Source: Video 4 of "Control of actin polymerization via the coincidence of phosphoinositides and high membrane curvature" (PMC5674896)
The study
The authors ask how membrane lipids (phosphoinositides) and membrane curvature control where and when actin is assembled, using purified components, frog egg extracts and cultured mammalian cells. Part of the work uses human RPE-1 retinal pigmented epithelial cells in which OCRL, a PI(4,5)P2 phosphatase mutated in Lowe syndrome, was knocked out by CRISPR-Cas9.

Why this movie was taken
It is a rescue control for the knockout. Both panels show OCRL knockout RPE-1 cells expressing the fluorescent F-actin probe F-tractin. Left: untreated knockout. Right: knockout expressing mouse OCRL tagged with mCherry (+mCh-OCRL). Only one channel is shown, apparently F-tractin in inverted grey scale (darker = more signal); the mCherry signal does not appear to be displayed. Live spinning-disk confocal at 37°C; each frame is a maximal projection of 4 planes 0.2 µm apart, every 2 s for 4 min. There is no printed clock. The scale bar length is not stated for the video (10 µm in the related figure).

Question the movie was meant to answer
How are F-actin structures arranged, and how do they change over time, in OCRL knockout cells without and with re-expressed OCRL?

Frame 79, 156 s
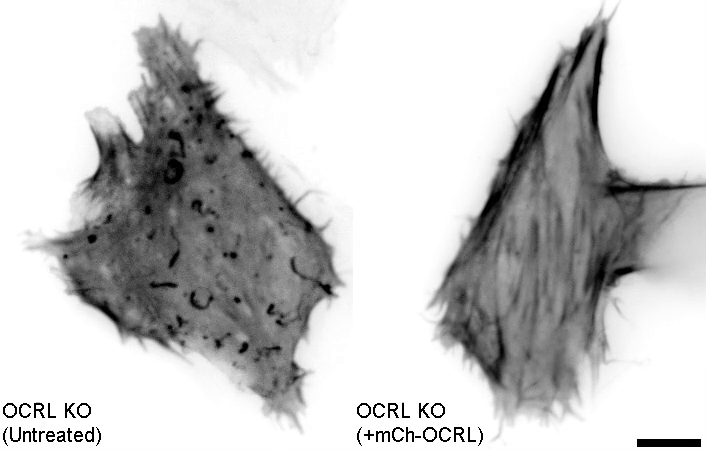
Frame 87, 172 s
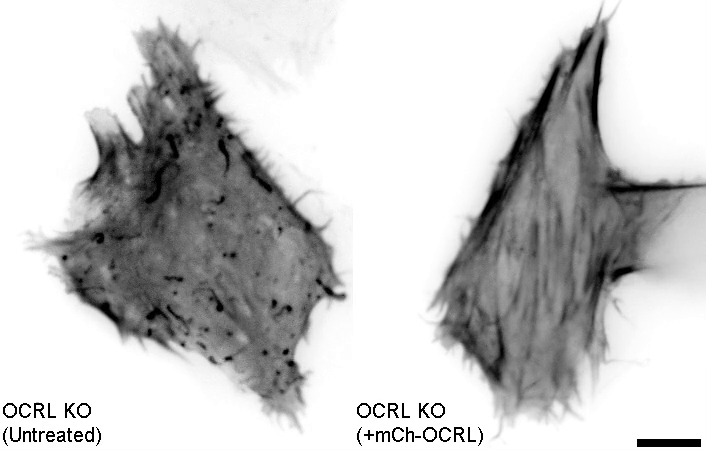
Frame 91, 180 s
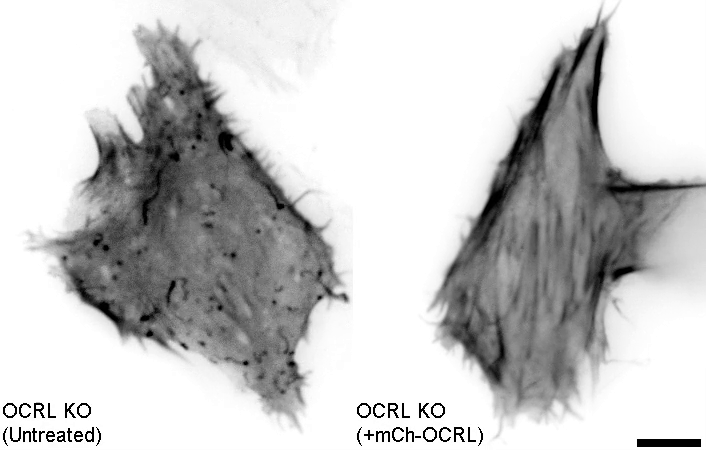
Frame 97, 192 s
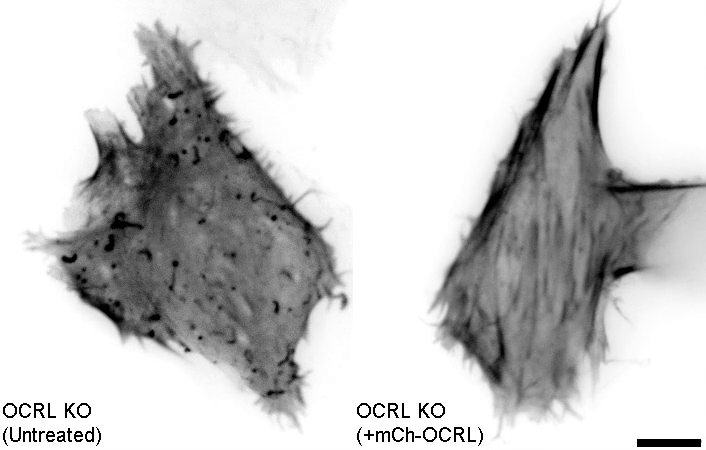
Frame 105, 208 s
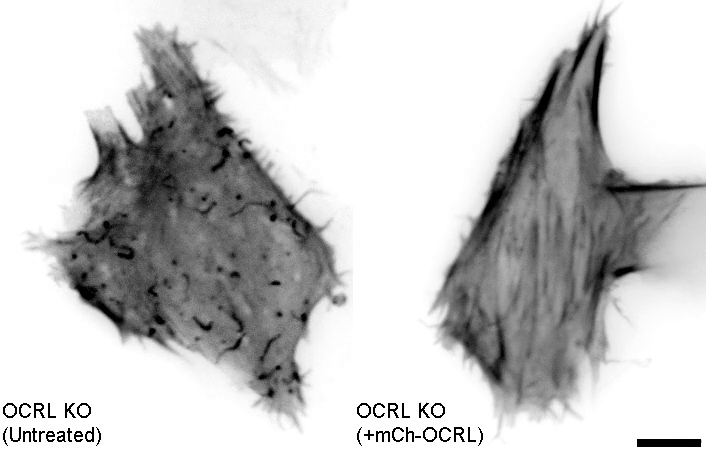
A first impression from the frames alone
A dense actin process pushed out at the cell corner later appears to curl into a hook or small loop outside the cell. Seen: F-actin extends a short process outward from this corner between about 156 and 172 s. It keeps an actin core at 178-180 s, and from about 192 to 220 s a small dense curl sits at the same place beyond the cell body. The notes describe the outgrowth but not the curling. Known: comets in OCRL-deficient fibroblasts can push membrane into processes. Inference: a comet may keep adding actin inside a membrane tube after it stops advancing, so the process bends or coils as comets do in the cytoplasm. That would make it different from a straight filopodium with parallel bundled actin. A floppy retraction fibre or a protrusion folding over in projection could look alike.

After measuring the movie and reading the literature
Actin comet pushes out a finger that curls
In one cell lacking the Lowe-syndrome enzyme OCRL, actin from a comet-fed spot at a cell corner filled a new finger about 4.5 micrometres long, which bent over, rolled into a small ring while its total actin signal stayed roughly flat, and then faded.

What cannot be tested comes first. The movie shows F-actin only, so membrane enclosure, filament type and the cause of bending are untested. There is one cell per panel, so no difference between genotypes can be claimed.

What is seen, in one event in one knockout cell, is clear. A comet passes the right-hand corner at about 42-50 s and leaves a dense actin spot, fed by more comet actin from about 122 s. At 154-162 s a faint nub appears beyond the spot, and over the next ten seconds dense actin fills it. It kinks at 172-176 s, reaches about 4.6 µm by 192 s, hooks, and by about 206 s has folded into a ring about 2.3 µm across that fades in place. Image shift is 1 px or less, and the stages join frame to frame, so it is not debris. Two straight spikes beside it keep their shape. The observation is confirmed.

The reader's mechanism is only partly supported. That comets push out membrane is known: Nández and colleagues showed it with a membrane marker in Lowe fibroblasts. That the comet keeps adding actin while the process coils is weaker. Signal outside the edge is flat from 176 to 204 s while the base loses actin, and no dense head advances at the tip. Balanced turnover could hide growth, and base clipping limits the early values. The early faint nub, ahead of the dense spot, also leaves room for an ordinary filopodium, and filopodia bend and coil.

A second event, on the upper-right edge of the same cell, fits steering better: a dense spot appears at the free end of a hook and next lies at the edge. It does not close into a ring.

Looser edge hooks or bent rods occur in 3 of 6 further knockout panels, and closed rings in 0 of 6. Against a simple comet link, control siRNA and DMSO panels showed none I could recognise, while INPP4A siRNA and Vps34-IN1 did. Dense-based hooks were seen in 0 of 2 OCRL-positive panels, but a thin fibre tip curls in the rescued cell. Four of 7 against 0 of 2 panels proves nothing, and the automatic count did not separate genotypes.

The authors' counting removed outer processes. Fig. S5F shows an unmarked late-coloured knob at this corner; Figs 7 and 8 show comets only. What remains new is the time course of one comet-fed process rolling up: a new case of a known kind.

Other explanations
(1) Ordinary filopodium nucleated at the corner, not pushed by a comet (about 0.15). For: faint thin nub precedes the dense actin; coiling filopodia are known (Leijnse 2022). Against: it fills with far denser actin from the comet-fed spot, and 2 of 2 neighbouring spikes stay straight. Test needed: SNX9/Arp2/3 and fascin markers; cannot be run here.
(2) Continued polymerisation at a comet head inside the tube, as the cause of curling (about 0.25). For: length rises about 0.14 µm/s at 174-192 s; in the second event a dense spot appears at the free end of the hook and next lies at the edge. Against: flat total signal, no dense advancing head at the corner tip. The flat signal cannot exclude balanced assembly and loss.
(3) Retraction with folding, or a floppy retraction fibre. For: at 192-208 s signal moves back towards the cell as the base empties, and a thin fibre tip curls in the rescued cell. Against as the ORIGIN: the process grew outward de novo. It remains a leading cause of the final curl and is included in the 0.7.
(4) Ruffle or bleb fold seen in projection (about 0.05). Four planes over 0.6 µm do not resolve vertical movement. Against: a continuous kinked rod in every frame.
(5) Debris or a neighbour's fibre: excluded by continuity from 154 to 206 s (about 0.01).

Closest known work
NEAREST: PMC4358339 (Nández 2014, opened by passages): Lowe patient fibroblasts and PIP5K-expressing cells; comets meet the plasma membrane and evaginate it into filopodia-like structures like those of Listeria (Fig. 7, Video 9). Same: OCRL loss, comet, membrane evagination. Differs: passages returned do not mention bending, hooks or rings; fibroblasts, not RPE-1. Its video was not available, so curling may be visible there.
PMC8960877 (Leijnse 2022, opened by passages): filopodia in several cell types bend, buckle and coil, explained by twist in the actin shaft. Same: coiling of an actin-filled process. Differs: conventional filopodia or pulled tethers, no comet.
PMC7147113 (Jarsch 2020, opened by passages): SNX9 in filopodium formation; the matches returned describe no OCRL comet process.
PMC3728924 (bacterial spread review, opened by passages): bacterial comet protrusions; no curling in the passages returned.
PMC5674896 (source, opened by passages): comets only.
LEFT AS NEW: the time course of one such process kinking, rolling into a ring with flat total actin signal, and fading; and one hook on the upper edge with a dense spot moving from its tip back to the edge.

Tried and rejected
Automatic count of transient objects outside each cell: 21 in Video 4 KO, 12 rescue, 28 wild type, 22 Video 3 KO, 37 control siRNA, 23 INPP4A, 39 DMSO, 79 wortmannin, 41 Vps34-IN1. It mixes ruffles and spikes, does not separate knockout from wild type (wild type exceeds both untreated knockouts), and is not a hook rate. Candidates were judged by eye, unblinded and not exhaustively. The skeleton turning angle was unstable and not used, nor was skeleton length after 204 s once the ring filled in; the ring-hole detector found no hole in any frame because the threshold filled the centre, so the ring rests on the images and the centre-to-rim values. Wild-type and wortmannin panels were seen only at coarse time steps. Searches for looping comet protrusions found no direct match, but cover only titles and abstracts of open papers.

